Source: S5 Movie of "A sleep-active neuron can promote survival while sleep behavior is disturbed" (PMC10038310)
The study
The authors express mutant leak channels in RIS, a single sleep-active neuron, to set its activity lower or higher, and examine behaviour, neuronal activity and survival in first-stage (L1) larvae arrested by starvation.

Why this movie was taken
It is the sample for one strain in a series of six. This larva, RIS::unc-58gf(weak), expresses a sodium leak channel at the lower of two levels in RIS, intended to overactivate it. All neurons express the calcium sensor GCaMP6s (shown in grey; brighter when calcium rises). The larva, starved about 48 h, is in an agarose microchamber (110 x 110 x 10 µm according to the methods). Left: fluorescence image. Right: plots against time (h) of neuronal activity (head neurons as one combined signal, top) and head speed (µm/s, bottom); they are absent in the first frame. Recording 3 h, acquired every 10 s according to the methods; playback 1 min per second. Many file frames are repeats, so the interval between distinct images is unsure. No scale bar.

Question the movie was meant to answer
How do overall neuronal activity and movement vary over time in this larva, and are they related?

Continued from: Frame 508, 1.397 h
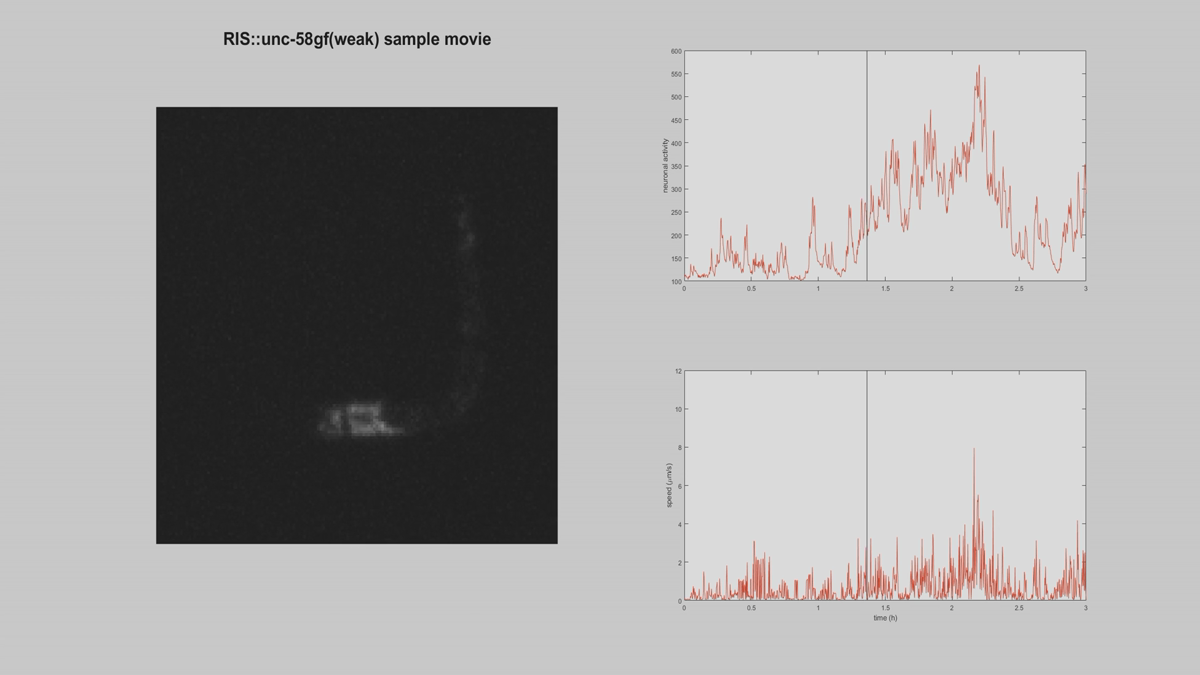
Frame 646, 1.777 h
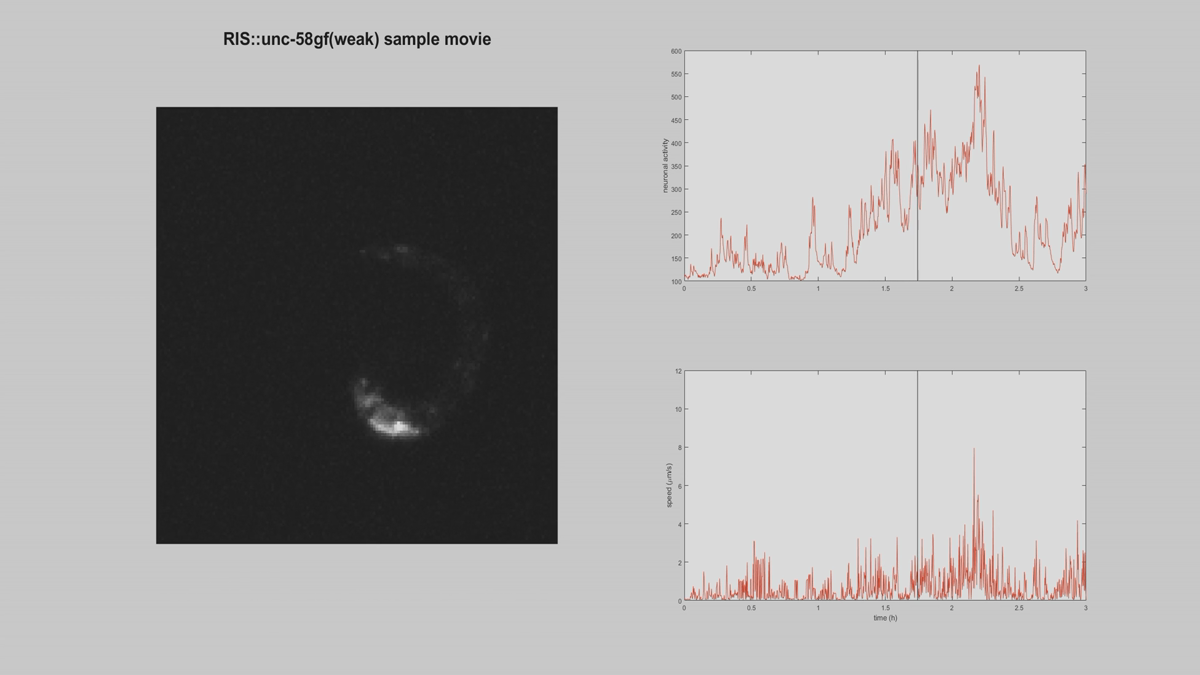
The larva's brain climbs to a higher active state, and its surges now come with deep bending of the whole body. It holds the L-shaped posture at first, then draws its head back and curls head and tail toward each other as head GCaMP6s brightens broadly, reaching about 410 near 1.56 h. Motor neurons are probably contracting muscle along the inner side; the curl may also crowd head cells together and exaggerate the brightening. From about 1.5 h a cell in the tail brightens to several times its earlier level and stays bright until about 1.59 h, so the arousal reaches neurons at the far end of the body, where crowding of head cells plays no part.

By about 1.62 h the body has opened, the tail cell has dimmed and head calcium has fallen to roughly 210. Until about 1.69 h the head scarcely moves while the tail still bends slowly. This trough is twice the sleep floor, so it looks like a pause in waking rather than full sleep. Calcium then rebounds to near 400, and the deep curling returns.

The higher trough strengthens the case for a slow arousing drive beneath the surges. RIS inhibition may be weak now, but RIS itself remains unseen.

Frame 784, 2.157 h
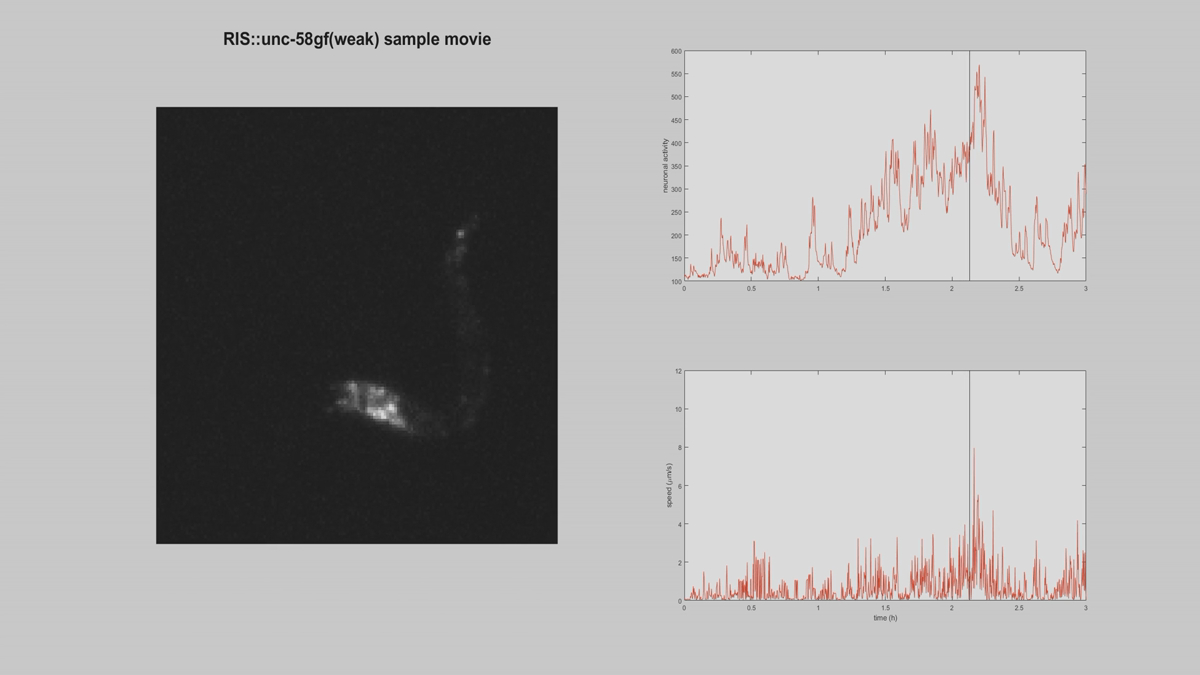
The larva's brain now stays active for more than twenty minutes, its calcium dipping and recovering without returning to the sleep floor. Head GCaMP6s peaks near 470 at about 1.84 h, dips to roughly 250 near 1.96 h, then climbs to about 400 by the 2.13 h cursor. The motor system stays engaged throughout: the posterior body repeatedly curls toward the head and opens again. This is sustained waking, consistent with a persistent arousing drive that RIS, leak or not, fails to override.

The link between activity and deep curling persists: the body rolls into its tightest coils between about 1.81 and 1.86 h, around the calcium peak, and lies more open during much of the dip. A tail cell flares again near 1.87 h, extending the arousal along the body. The link is not strict, since the larva lies in an open L at the cursor with calcium near 400. Crowding of head cells therefore cannot explain the elevated signal by itself.

Head speed bursts reach about 4 µm/s after 2.0 h, as the larva shuttles backward and forward around the bend in large strokes within tens of seconds. Backward and forward command circuits, such as AVA and AVB, probably alternate quickly, so strong motor drive yields little net travel.

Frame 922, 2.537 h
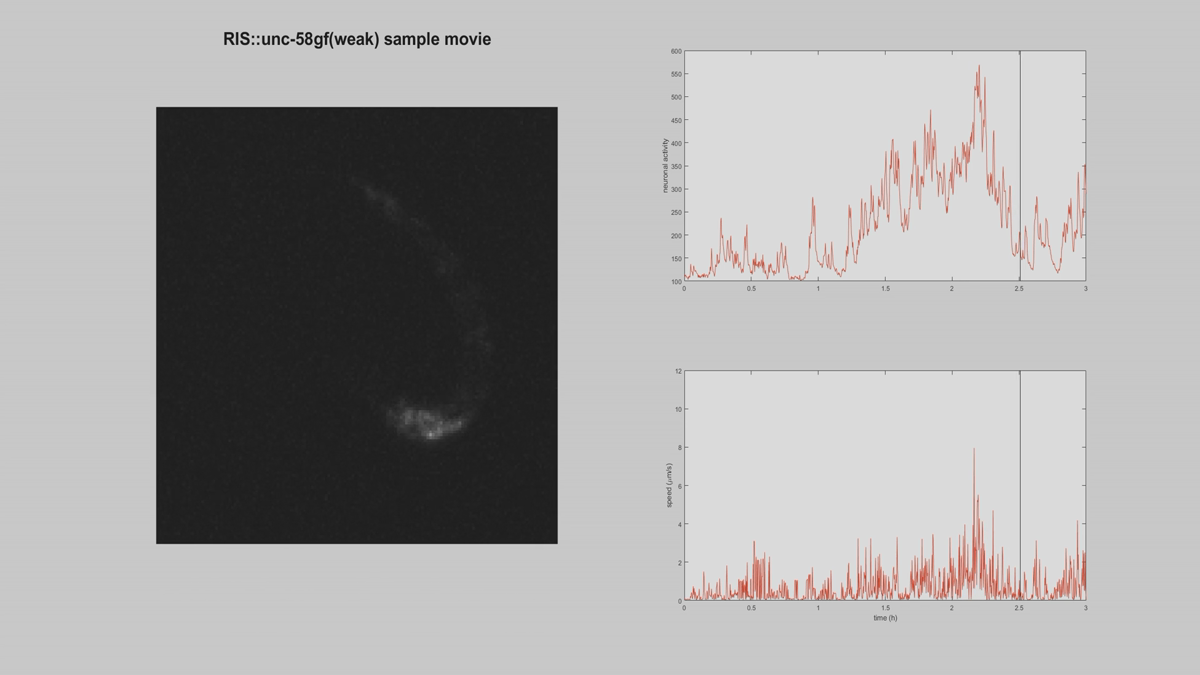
The larva's nervous system reaches its most active state, then winds down over roughly a quarter of an hour. Head speed peaks at about 8 µm/s near 2.17 h as the whole body springs forward out of a deep backward retreat and advances into a U, the tail following the curve. Head calcium is already rising steeply and peaks near 570 at about 2.19 h. The tail neurons and a row of probable ventral cord motor neurons also brighten, so arousal reaches well beyond the pooled head signal.

At this calcium peak the larva reverses out of the U, re-enters it and curls into a ring, all within about a minute, before it returns to an L with its head still bright. Opposing command circuits are thus used in quick succession in the same state of arousal. A later surge, to about 430 near 2.30 h, brings another forward lunge at nearly 5 µm/s, and a last deep retreat follows near 2.37 h.

Calcium falls in steps to about 150 to 200 by the 2.5 h cursor. Head GCaMP6s dims even between similar L postures, which argues for a real calcium fall. From about 2.44 h the body moves little, then backs slowly around the curve, so this may be the edge of quiescence but not yet clear sleep. The persistent drive may be fading or RIS inhibition returning; neither is visible.

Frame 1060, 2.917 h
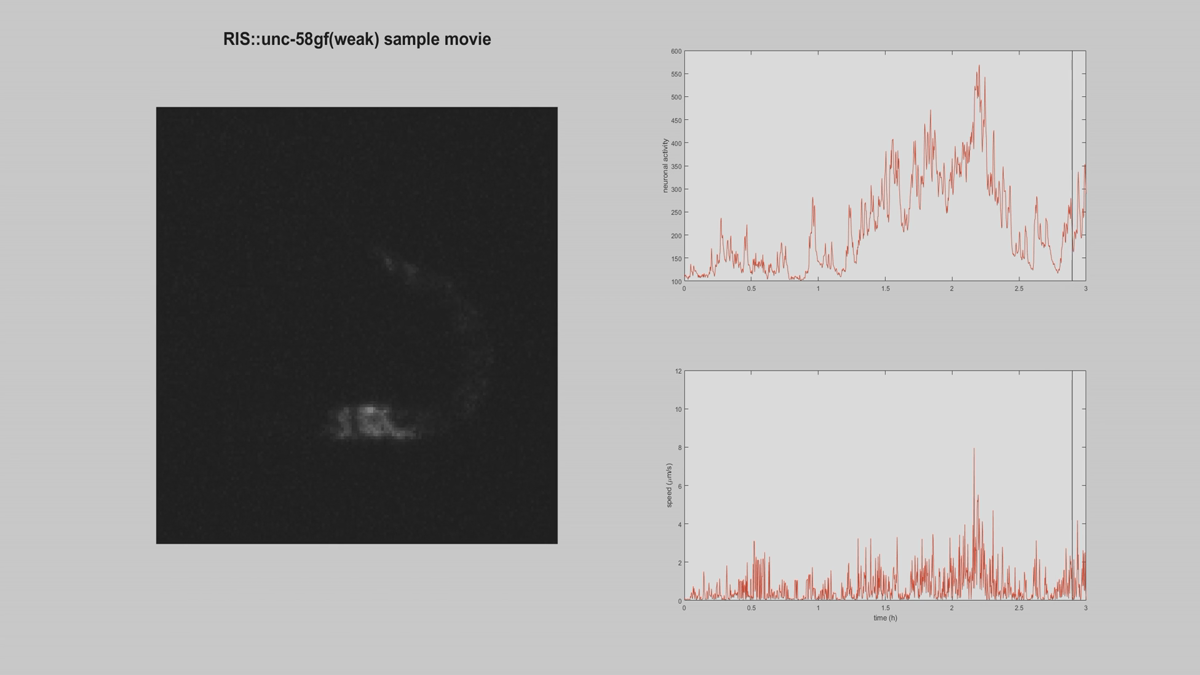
The larva's brain switches from sustained activity to short surges separated by quiet bouts, so the persistent arousing drive has probably weakened. Head calcium falls to about 125 near 2.6 h, jumps to about 285 at 2.63 h, rises again to about 235 near 2.7 h, sinks to about 120 near 2.79 h, then reaches about 280 just before the 2.9 h cursor. In both troughs the larva stops: it holds one posture for nearly three minutes before 2.6 h, and from about 2.72 to 2.80 h the head stays in place while calcium drains and the tail at most drifts. Calcium and movement fall together, so these are probably short sleep bouts, though arousability was not tested and they last less than the earlier long one.

The surge at 2.63 h begins with a bend and small tail-first retreat, turns into a rapid forward advance of head and tail, then into another retreat with a C-shaped curl, all within about two minutes and with speed near 3 µm/s. In the last surge the head pushes forward along the curve and speed bursts return. A single surge can thus contain both directions, which supports a brain-wide arousal signal separate from forward or backward command. RIS may be switching on at the troughs, as it does at sleep onset in other starved larvae [PMC6264389], but the weak leak does not prevent rapid reactivation.

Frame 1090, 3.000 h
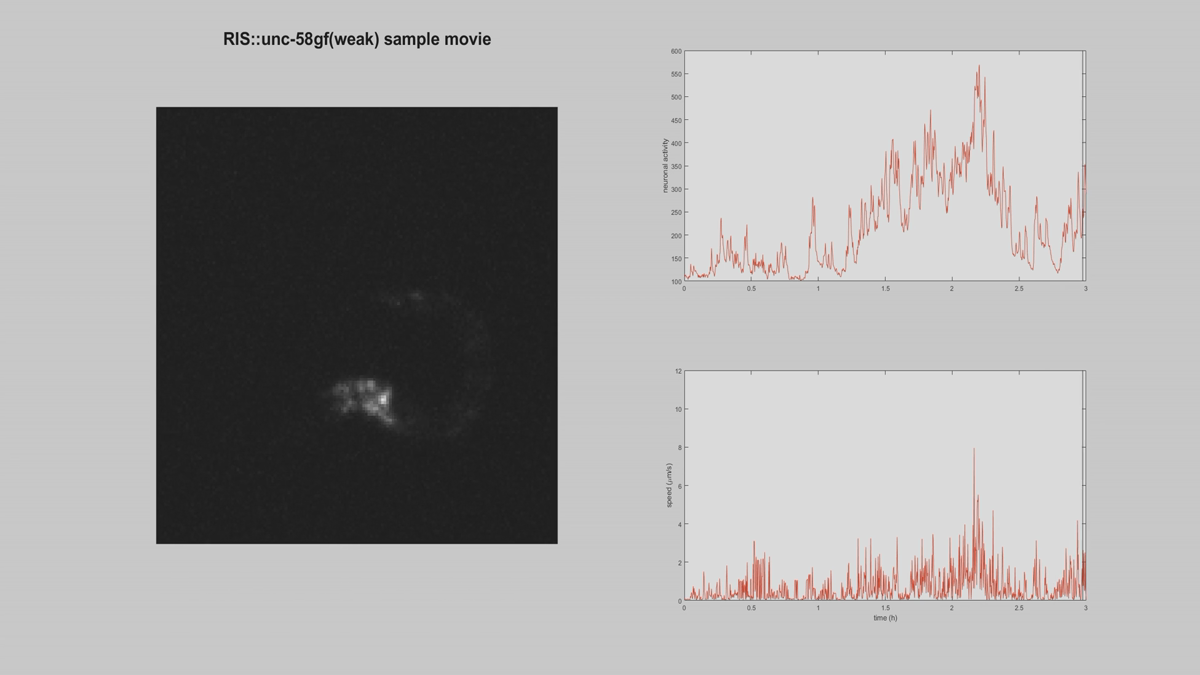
The larva ends the recording in renewed arousal, its brain surging twice within minutes and its body moving vigorously, so the wind-down did not settle into lasting sleep. The first surge builds as head and tail slide backward around the curve in a large reversal; the larva then springs forward and hooks its body, and this forward lunge coincides with the calcium peak of about 335 near 2.94 h and a speed burst of about 4 µm/s. It stretches out along the curve and backs slowly into an L, while calcium dips to about 200. It finally curls head and tail toward each other into a C, and head GCaMP6s brightens, most strongly in one cell or cluster, as the trace rises toward 350. Crowding may exaggerate this.

Backward and forward command circuits probably alternate under a returning arousal drive. Across three hours, calcium and movement rise and fall together over minutes to tens of minutes but match less closely burst by burst. The weak leak permits quiet periods and strong waking alike; whether it alters RIS or sleep needs RIS recordings and a comparison of many larvae.

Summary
The pooled GCaMP6s signal reports how active the larva's head neurons are as a group, and head speed reports motor output. In other starved arrested larvae, RIS depolarises at sleep onset, head-neuron calcium falls and movement stops [PMC6264389]; here RIS carries a weak sodium leak but cannot be identified. For the first 1.2 h the larva is mostly still with low calcium, broken by short arousals near 0.27, 0.46, 0.7, 0.95 and 1.1 h. The longest quiet bout, roughly eight minutes at 0.78 to 0.91 h, has calcium at its floor or just above it and ends in a brain-wide surge with a reversal. From about 1.2 h surges ride on a rising baseline, with repeated body curling and, from 1.5 h, a bright tail cell. Head speed peaks at about 8 µm/s near 2.17 h, and calcium at about 570 near 2.19 h. Activity then winds down to short still bouts near 2.6 and 2.78 h, and surges with vigorous movement return by 3 h. The slow rise probably reflects an arousing drive, waning RIS inhibition, or both.

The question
Neuronal activity and movement both fluctuate, and they are positively related. Head movement measured from the images correlates with head brightness at about 0.65 for images 20 s apart, and about 0.9 after smoothing over minutes; minute-to-minute fluctuations alone agree less well (about 0.5). Still bouts come with low calcium, and both signals reach their maximum near 2.2 h. Burst by burst the relation is looser: between 1.6 and 1.69 h the head scarcely moves although calcium is twice its floor. The speed burst plotted at 0.5 to 0.6 h has little matching body movement and is probably a tracking error, so it is not evidence for movement without brain activity. The 0.992, 1.397, 2.157, 2.537 and 2.917 h frames support the relation. Posture may affect brightness, and one larva cannot show what the leak does. The wild-type sample larva of the same series rises and falls in both signals roughly every twenty minutes, while the strong-leak sample never reaches a quiet floor. This larva still has quiet bouts, but its one waking period of over an hour is longer than any in that wild-type sample; many larvae are needed to tell whether that is the leak.

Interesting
1. Similar head surges accompany a reversal (0.95 h) and a forward advance (about 1.23 h), and both directions occur within single surges near 2.2 and 2.63 h. Arousal may be broadcast separately from direction commands. Moderately sure; test by imaging identified AVA and AVB neurons together with the whole head.

2. The baseline climbs for about an hour, then collapses within roughly a quarter of an hour. A slow neuromodulatory or hunger-related state could cause this, but so could arousal by the imaging light, since strong blue light inhibits RIS and ends quiescence in arrested larvae [PMC6264389]. The rise is clear, its cause unknown; test with longer recordings, varied light dose, light-insensitive *lite-1* mutants, neuromodulator mutants and simultaneous RIS imaging.

3. Over the whole recording neither signal clearly leads the other, but after the maximum the smoothed head movement falls to half about four minutes before head calcium does. An arousal state may outlast its motor output, or posture may keep the head bright. Low confidence, as it is one event; test with many larvae, a calcium-insensitive reference fluorophore, and imaging during muscle paralysis.

